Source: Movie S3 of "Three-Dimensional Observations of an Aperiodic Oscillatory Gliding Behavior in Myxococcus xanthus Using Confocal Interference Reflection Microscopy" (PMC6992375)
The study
The authors use label-free confocal interference reflection microscopy (IRM) to examine how live M. xanthus bacteria sit and move on a glass surface in liquid medium, comparing wild type with motility mutants. Light reflected at the glass-medium and medium-cell boundaries interferes, so the brightness and colour order of fringes depend on the distance between cell and glass.

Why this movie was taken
It films a ΔpilA mutant, which lacks the type IV pilus subunit PilA, to test the part played by these pili. Cells were left in a glass-bottom dish for 20 min before imaging. There is no fluorescent label. In the paper's M. xanthus confocal images, reflected 488-nm light is cyan and 635-nm light is magenta, merged in one panel, with uneven background brightness corrected. There are 100 frames; the printed clock runs from 00:00 to 05:21 (min:s), so about 3.2 s per frame. Scale bar 20 µm.

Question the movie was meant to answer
Without PilA, do cells contact the glass and move on it, and what interference pattern, if any, do they give?

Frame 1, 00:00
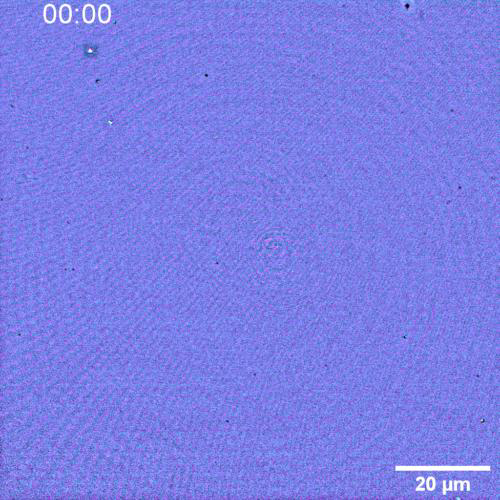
Myxococcus xanthus is a flexible rod, typically 5-7 µm long and about 0.5 µm wide, that cannot swim and needs a surface to move. Other work describes two engines. Type IV pili extend from the leading pole, attach, and are retracted to pull the cell forward. Gliding instead uses envelope-spanning Agl-Glt complexes that couple to the surface at focal adhesions along the cell body. PilA is the pilus building block, so ΔpilA cells lose pilus pulling but should keep the gliding machinery. The test is whether that machinery can engage glass under liquid without pili to bring the cell down and hold it there.

At the start, no ΔpilA cell is recognisably attached. A cell near the glass should appear as a fringed rod roughly a third as long as the scale bar, yet the surface shows only scattered specks too small to be whole cells; the faint rings and stripes are optical background. After 20 min of settling, this suggests poor attachment, but cells higher in the medium would escape detection, and one empty field cannot exclude low density. If attachment has failed, missing pili are one explanation; another is reduced exopolysaccharide, which has been reported in pilA mutants.

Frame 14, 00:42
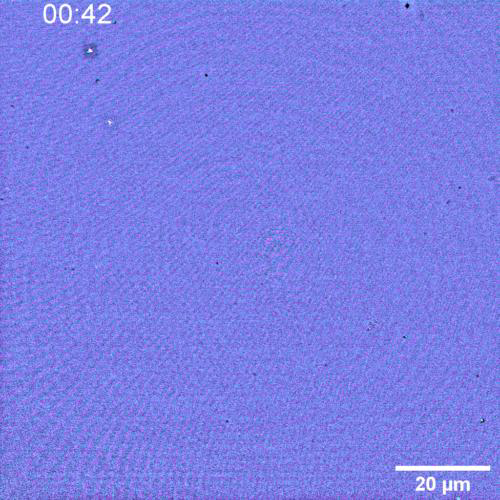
The ΔpilA population still has no stable hold on the glass: no lasting, rod-shaped contact forms, and nothing glides across the surface over these 42 s. What does appear are brief visits. The clearest is a broken patch with a core about 2-3 µm wide in open glass right of and below the field centre, faint at 00:25-00:29, strong at 00:32-00:35 and nearly gone by 00:42. A second visitor shows at the left edge between 00:16 and 00:29 and stretches to about 5 µm, one cell length, in its last frame. In the lower half a faint patch at 00:03-00:06 leaves a short row of curved fringes at 00:19.

These are probably unattached cells wobbling in the liquid, with a pole or part of the body dipping close enough to reflect before thermal motion carries it away; movement during the scan would break up the pattern. Drifting debris remains possible, though a row of fringes is what a tilted rod would give. If they are cells, the bacteria do reach the glass, so an empty suspension becomes less likely and the failure lies in holding on. The main patch changes in place rather than travelling, but gliding is only a few µm per minute, so this short visit says little about the gliding motors themselves.

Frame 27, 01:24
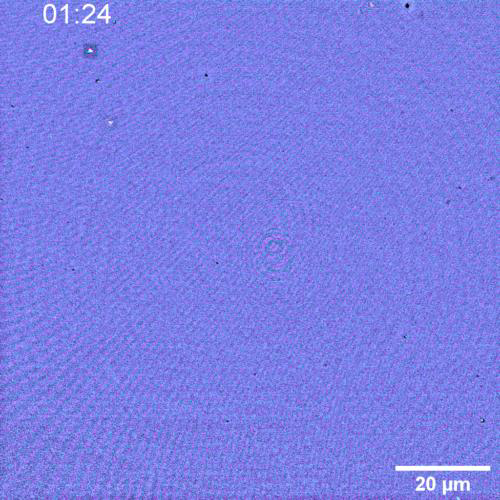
The ΔpilA cells still fail to settle, but they are not absent from the glass. Near the right edge a visitor flickers from 00:45 to 00:58 and at 00:55 shows for one frame as a slanted rod about 4 µm long, its end against a fixed speck. This is the most cell-like shape so far. It is only a trace by 00:58 and returns weakly nearby at 01:05, so even a flat-looking approach beside a speck did not become a hold. A second visitor plays along the top edge, left of the fixed dark speck, from 00:55 and is strongest at 01:21-01:24. The earlier patch in open glass is gone by 00:48. The central rings strengthen and fade in place without any rod outline, so they are optical rather than a cell landing.

The lack of gliding does not show that the motors are broken. In other work, pilA mutants glide on agar at about 2.3 µm/min (PMC11444678), and Agl-Glt complexes produce thrust only where they couple to the substrate. Without sustained contact, working motors would have nothing to push against. Pili, or the exopolysaccharide linked to them, are therefore probably needed here to hold the cell down before gliding can start, though this movie cannot separate the two.

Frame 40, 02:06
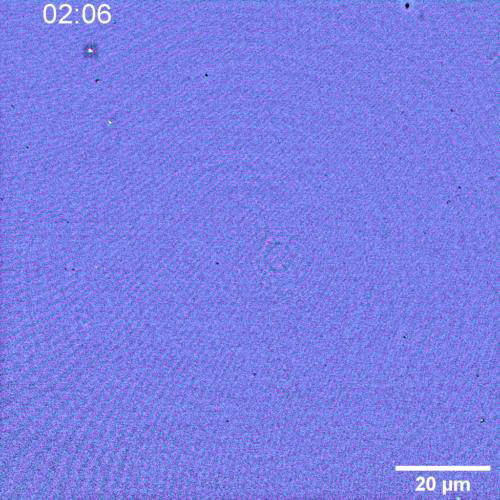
The ΔpilA cells still gain no lasting hold: no fringed rod stays and nothing glides, yet visits continue at three sites. The top-edge visitor returns as short curved streaks at 01:30-01:34 and again, cut by the edge, at 01:40. A small, broken patch low in the field, near the midline, shows at 01:37-01:43, with a weaker trace in about the same place at 02:00. Near the right edge, faint streaks at 01:34-01:37 are followed at 01:56 by a striped patch several µm across. None of them remains distinct at 02:06.

If the low traces come from one cell, it hovered near the glass for some 20 s, dipping in and out of reflection range. That needs no adhesive tether: a rod this size should diffuse only a few µm in that time, and weight keeps settled cells low while thermal motion lifts them micrometres off the glass. The same slow wandering could explain the repeat visits along the top edge. Separate cells or drifting debris could look the same. Either way, reaching the surface does not seem to progress to the close, sustained contact gliding needs, which fits a defect in adhesion more than in arrival.

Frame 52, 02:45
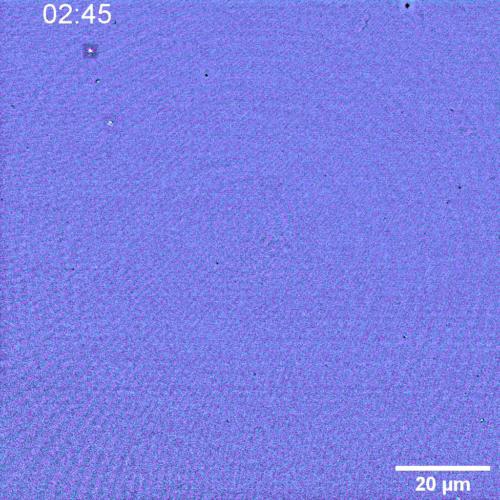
The ΔpilA cells still do not convert approaches to the glass into attachment. A small patch shows at 02:13-02:16 right of the centre, and fainter ones lie low in the field at 02:13-02:32. The clearest event is at 02:29, near the right edge at about a quarter of the field height, where a straight, dark bar about 3.5-4 µm long appears for one frame: probably a loose cell lying briefly almost parallel to the glass. It is gone at 02:32, but a weak patch is back in the same place at 02:39, with faint curved fringes at 02:42. At the top edge, left of the fixed dark speck, a patch at 02:39 becomes a narrow outline about 3-4 µm long at 02:45, again cell-like.

The fringes favour cells over debris here, because a row of them arises where a surface slopes away from the glass, as a tilted rod does. Visits now recur near the right and top edges. Loose cells that wander only slowly would do this, and so would a weak tether or a locally sticky patch of glass. No visitor keeps the same outline from frame to frame, which speaks against a firm hold. None shows the steady travel along its long axis that gliding would give, but contacts this short could hardly reveal it.

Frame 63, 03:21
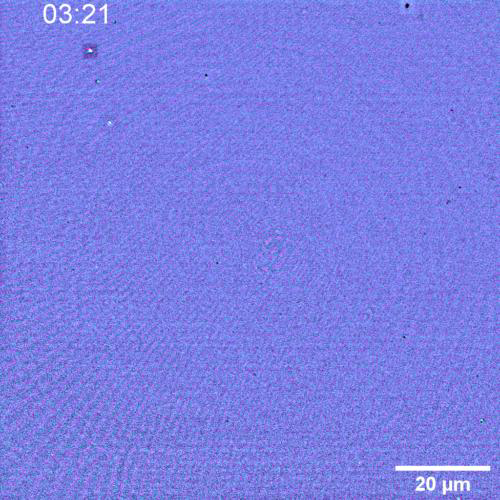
The ΔpilA cells remain at the stage of approaches: none has attached or begun gliding by 03:21. The longest approach so far is near the right edge, where the visitor already faint at 02:39 stays within a few µm until 03:01, changing every frame. At 02:48-02:55 it shows a row of curved, nested fringes, the pattern expected of a rod with one end close to the glass and the other lifted. The fringes lie about 1 µm apart at 02:52; for light returning through water that corresponds to a tilt of roughly 10°. A separate patch cut by the right edge shows at 03:01 and 03:14-03:18. The top-edge outline lingers as shifting patches to 02:55 and is gone by 02:58. Right of and below the centre another visitor appears at 03:11-03:18, also with nested fringes.

These patterns make cells more likely than debris, and the changes between frames suggest they are loose and rocking. Bacteria and clean glass are usually both negatively charged, so they repel at close range. A thin pilus can reach across that gap and hold while the cell is drawn in. Without pili, and perhaps with less exopolysaccharide, these cells probably lack that bridge, though the movie does not show the forces involved.

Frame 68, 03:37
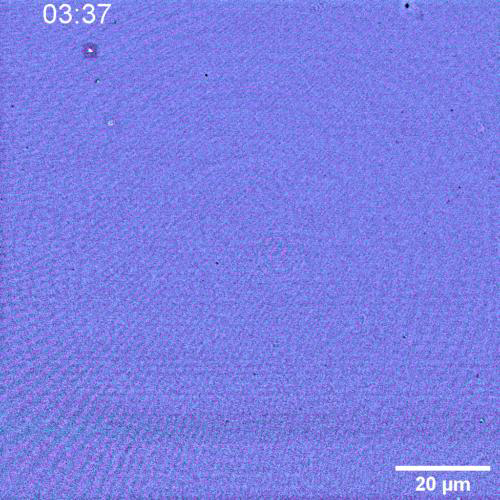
The ΔpilA cells still only brush the glass: no fringed rod settles and nothing glides over these 16 s. A small patch near the top edge, left of the fixed dark speck, is clear at 03:24, weaker at 03:27 and gone by 03:31. Faint patches follow at 03:34-03:37, one at the top edge nearer the midline and one near the right edge, about a quarter of the way down. All are small enough that debris remains possible.

The right-edge patch lies within a few µm of where the visitor of 02:39-03:01 showed, and of the one cut by the edge at 03:14-03:18. It may be the same cell dipping back: an untethered rod would diffuse only several µm in the 20-odd seconds between, so returning nearby needs no sticky site or pilus. A different cell would look the same. Continued approaches without retention again suggest that holding on, rather than reaching the glass, is the limiting step.

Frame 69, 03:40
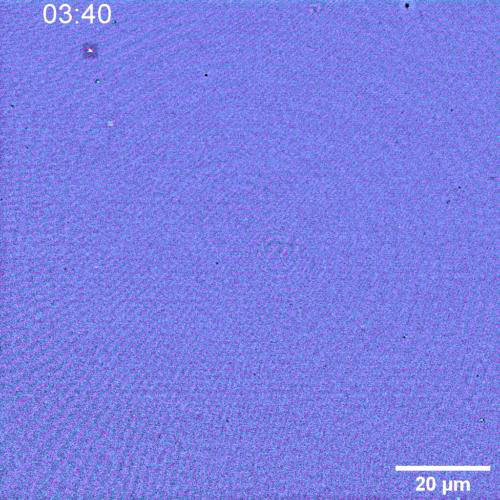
The ΔpilA cells still gain no hold on the glass over these 3 s: no fringed rod forms and nothing glides. The faint patch near the right edge is gone by 03:40, so if it was the earlier visitor dipping back, its return did not become an attachment either. The visitor at the top edge near the midline does the opposite: its weak, speckled trace sharpens at 03:40 into a compact patch with a dark core, so part of it has probably come closer to the glass. The ring and stripe changes elsewhere are optical background, not cells landing.

Loss at one site and strengthening at another within a single frame interval fit untethered cells, since thermal motion needs to lift, lower or tilt a cell by only a fraction of its length to change the reflection, though drifting debris could do the same. The stronger patch does not yet indicate adhesion: only a stable, rod-shaped pattern kept over several frames would suggest that the cell was being held.

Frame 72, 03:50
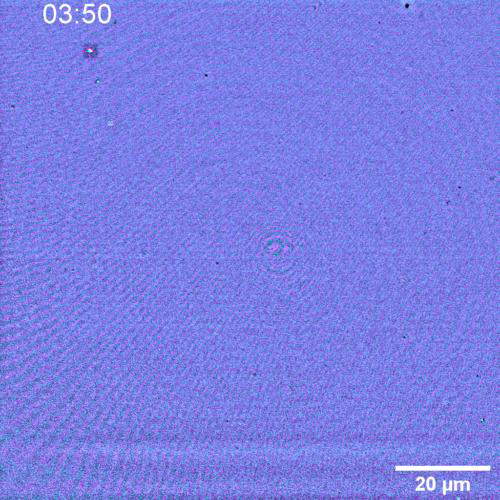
The ΔpilA cells remain unattached: over these 10 s no fringed rod forms and nothing glides. The top-edge visitor near the midline weakens to faint lines at 03:44, is just cut by the edge at 03:47, and shows again as a small, distinct patch at 03:50, within about 1 µm of where it was at 03:40. If it is one cell, it is probably hovering at the limit of reflection range and rocking or dipping, without drawing more of its body onto the glass; debris could behave in the same way. The bands crossing the whole field and the changing central rings are optical, since no cell could alter the reflection along an entire scan line.

Coming back to almost the same place after several seconds is within reach of simple diffusion, because a rod this size moves only a micrometre or two per frame interval. It could also mean a weak hold at one point, but such a hold should leave a steady mark between the returns, and none is seen. The spell says nothing new about the gliding motors.

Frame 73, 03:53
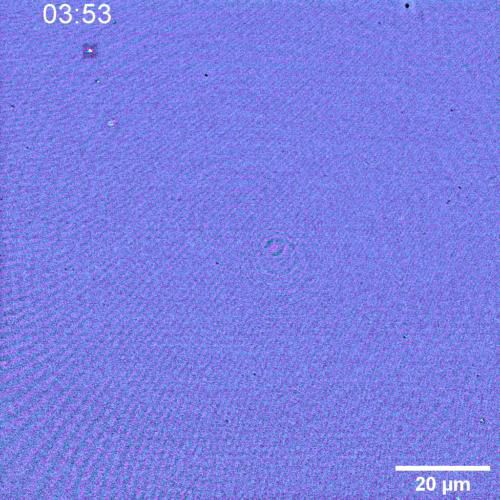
The ΔpilA cells still hold nothing over these 3 s: none attaches, none glides, and no new visitor stands out from the flicker of the optical background. The small top-edge patch near the midline, distinct at 03:50, is gone at 03:53, so that dip, if it was a cell, again ended without a hold.

At a few µm per minute, a gliding cell would move only about 0.1-0.2 µm between these frames, so the lack of travel says nothing about the Agl-Glt motors. The absence of a contact is more informative, because a held cell should persist from frame to frame as a fringed rod. The small specks stay sharp and in place; if they lie on the glass, focus has been kept and is unlikely to be hiding attached cells. Loose cells may still be present higher in the liquid, beyond reflection range.

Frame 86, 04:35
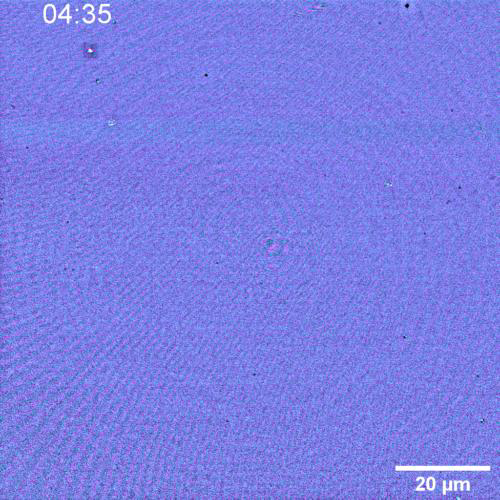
The ΔpilA cells reach the glass more often over these 42 s but are not held there: no stable rod forms and nothing glides. At 04:16, right of and above the centre, a slanted rod about 5 µm long shows for one frame, the length of one M. xanthus cell; it is a faint patch at 04:19 and gone at 04:23. The longest visit is at the top edge, just right of the midline. After patches cut by the edge at 03:57-04:03, a visitor appears there at 04:19 and stays for the rest of the interval: a row of nested fringes at 04:26-04:29, a streak about 7 µm long at 04:32, and a shorter, rearranged one at 04:35. These look like one rod rocking between tilted and nearly flat, though two cells could alternate. Short-lived compact spots at 03:57-04:00 in the lower half, at 04:06 right of the centre, and at 04:26 and 04:35 nearby could be cell poles or debris.

The cell-sized shapes and fringes strengthen the case that cells are present and that retention is limiting. The approach at 04:32 brings nearly a whole body close to the glass, yet by the next frame the outline has already changed, so lying down briefly is not enough to stick.

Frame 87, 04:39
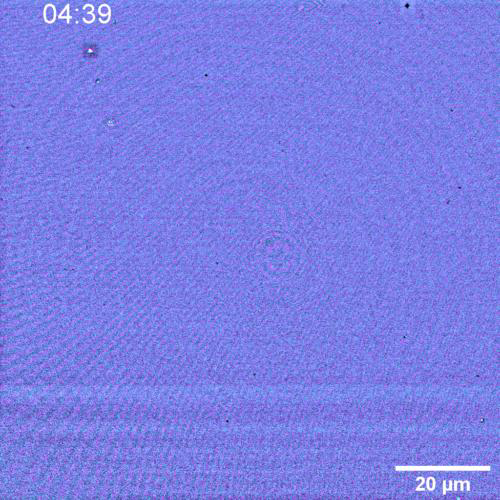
The ΔpilA visitor at the top edge has now stayed near the glass for about 20 s but has not settled. At 04:39 it is still there, just right of the midline, but its streak has broken into a small patch and a row of nested, slanted fringes. Such a row means that the gap to the glass changes along the body, so the rod is probably tilting up again after lying flatter at 04:32. A held rod should keep the same outline and fringes from one frame to the next. The edge of the field may cut off part of it.

Staying for about 20 s does not require an adhesive bond, because a settled cell can hover that long under its own weight and diffuse only a few µm. The small spot right of the centre is gone, so that visitor left no attachment either. No cell glides, and the new bands spanning the lower field are optical. Coming close to the glass again falls short of the firm contact that gliding motors would need.

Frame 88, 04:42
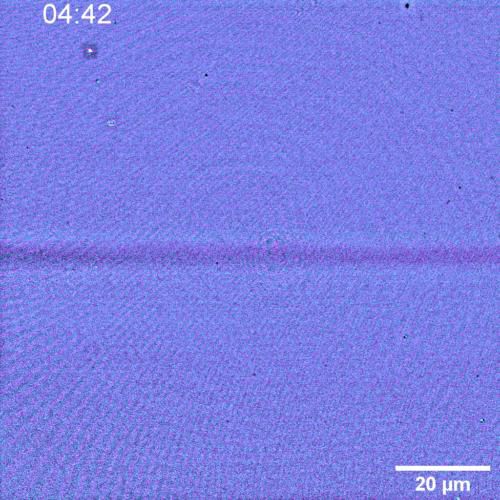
The ΔpilA visitor at the top edge is less close to the glass: by 04:42 only a weak set of short curved fringes remains just right of the midline, without the streaks of 04:32-04:35. If it is a cell, it has been within reflection range for over 20 s and has probably tilted or risen a little further, so that only one end still reflects. The lack of any stable outline over these frames is what a loose rod jostled by thermal motion would give, whereas an adhering cell should have kept or sharpened its fringes.

No other visitor stands out and no cell glides. The dark band across the whole field is optical. Even the most convincing approach so far has therefore not become a visible attachment.

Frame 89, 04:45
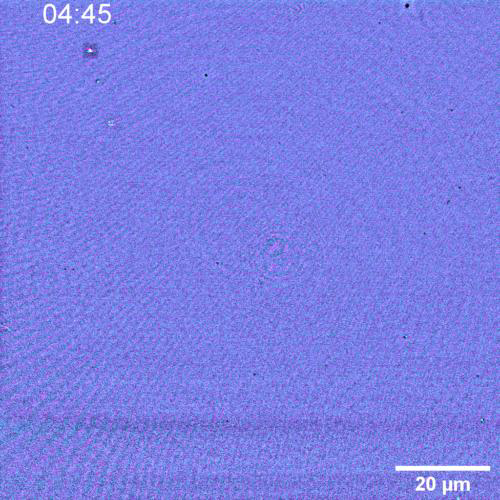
The ΔpilA visitor at the top edge, just right of the midline, is still there: at 04:45 it shows three or four nested fringes, more distinct than at 04:42. If this is one cell, it has hovered within reflection range for about 25 s, its signal weakening and strengthening as thermal motion changed its gap or tilt. A row of fringes without a flat, even stretch suggests that one end is near the glass and the rest slopes away. The pattern differs between frames and never shows a steady rod outline, so the cell is probably loose. A weak hold at one point, with the rest of the body wobbling, cannot be excluded, and neither can a second cell.

A tiny streak also appears at the left edge, about two thirds of the way down. It could be the end of a cell cut off by the field, or debris. No cell glides.

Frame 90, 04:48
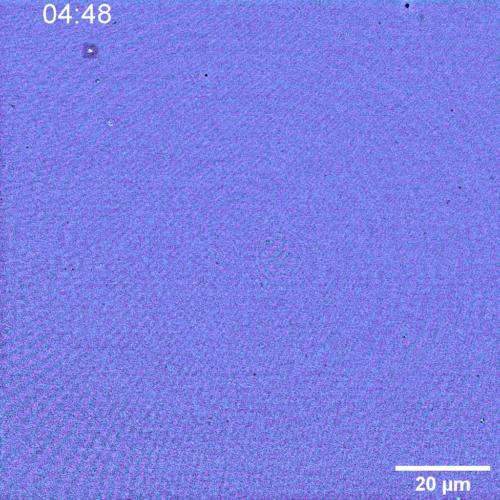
The ΔpilA visitor at the top edge has almost dropped out of reflection range: the nested fringes of 04:45 are reduced to barely visible arcs at 04:48. If it is a cell, thermal motion has probably lifted or tilted it further, or is carrying it past the edge of the field. This does not favour a hold at one point, because an anchored pole should leave a small, steady reflection even while the rest of the body wobbles. One weak frame is not proof, since this signal has faded and returned before.

At the left edge, the tiny streak is reduced to a trace barely above background, so it shows no firm contact either. The smudge just right of the dark speck at the top has been there since the start and is fixed, so it is not a visitor. No cell attaches or glides.

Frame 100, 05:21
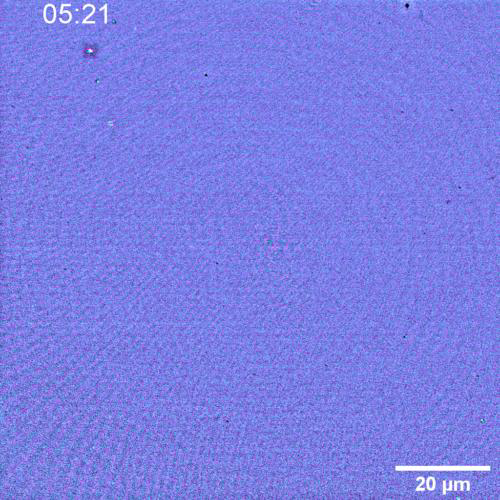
The ΔpilA cells reach the end of the movie still touching the glass only briefly: by 05:21 no fringed rod has stayed and nothing glides. Right of and above the field centre a small, compact patch at 04:52 shifts by about 3.8 µm at 04:55 and a further 2.5 µm at 04:58, and is gone by 05:01. If it is one object, that is some 45-70 µm/min, far faster than gliding at about 2.3 µm/min (PMC11444678). It is also at the high end for a diffusing rod of this size, so liquid drift, a smaller particle or separate dips are possible. A spot beside the central rings behaves similarly at 05:14-05:18.

At the top edge, just right of the midline, the visitor returns from 05:01, first as nested fringes and then as a rod-length streak of about 4-6 µm at 05:11-05:14, before fading to a trace by 05:21. As at 04:32, a nearly flat approach lasts only a frame or two. Such repeated returns keep a weak tether, or one loose cell lingering there, both possible.

Overall, retention appears to fail before gliding can be tested. Missing pili or reduced exopolysaccharide could explain this, but this movie alone cannot separate them.

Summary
M. xanthus cannot swim, so it must hold a surface before either of its engines can move it. In other work, type IV pili pull the cell and Agl-Glt complexes drive gliding where they couple to the substrate. Cells without PilA still glide on agar, at about 2.3 µm/min (PMC11444678), so ΔpilA cells keep working gliding machinery.

Here that machinery never visibly gets a grip. No fringed rod lies on the glass at 00:00, and no visitor keeps its place and outline for more than a few seconds up to 05:21. What the glass receives is a stream of short approaches, probably loose cells brought within reflection range by settling and thermal motion. Some have the length and shape of a cell for a single frame (00:55, 02:29, 04:16, 04:32, 05:11); others show rows of nested fringes, as a tilted rod would (02:48-02:55, 03:18, 04:26-04:29, 04:45). The longest visits last about 20-30 s, near the right edge (02:39-03:01) and at the top edge (04:19-04:48), and the pattern changes in every frame. Attachment therefore probably fails before gliding can begin.

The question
ΔpilA cells probably reach the glass but make no stable, close contact with it, do not glide on it, and give only fleeting interference patterns: partial fringe rows and brief rod-length streaks. The compact spots without fringes could be debris.

The study's companion films help. Wild type and ΔaglQ, which lacks a gliding motor part but has pili, both show many persistent fringed rods, while ΔaglQ ΔpilA leaves the glass almost as bare as here. So lasting contact goes with PilA and does not need a working gliding motor.

The films cannot show how many cells were above the glass, or whether missing pili or lost exopolysaccharide is the cause; pilA mutants have been found to lack exopolysaccharide (PMC4319316). A cell count in the liquid, a complemented strain, and mutants with pili but no exopolysaccharide, or the reverse, would separate these.

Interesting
1. Visits cluster. A strip along the top edge is visited in about a third of the frames from 00:55 on, while most places in open glass of similar size are visited in none or one or two. One or a few loose cells wandering slowly could do this, as could a weak tether or a cell held just outside the field. Confidence in the clustering is moderate, in the cause low. A wider field and tracking of membrane-labelled cells would test it.

2. Cells seem to lie nearly flat for only a frame or two and then tilt up again. Fringe spacing near 1 µm suggests tilts of roughly 10°. This hints that lying along the glass is not enough to stick without a pilus or exopolysaccharide. Confidence is low to moderate, because motion during the scan distorts the fringes. Faster scanning or holographic tracking, with varied ionic strength, would test it.

3. In the ΔaglQ ΔpilA film a patch beside a speck stays for minutes while changing shape, like a cell held at one point. No visitor here does so. This suggests that cells lacking PilA can occasionally be caught without pili. Confidence is low, since it is essentially one case; glass with defined adhesive spots or a chitosan coating would test it.

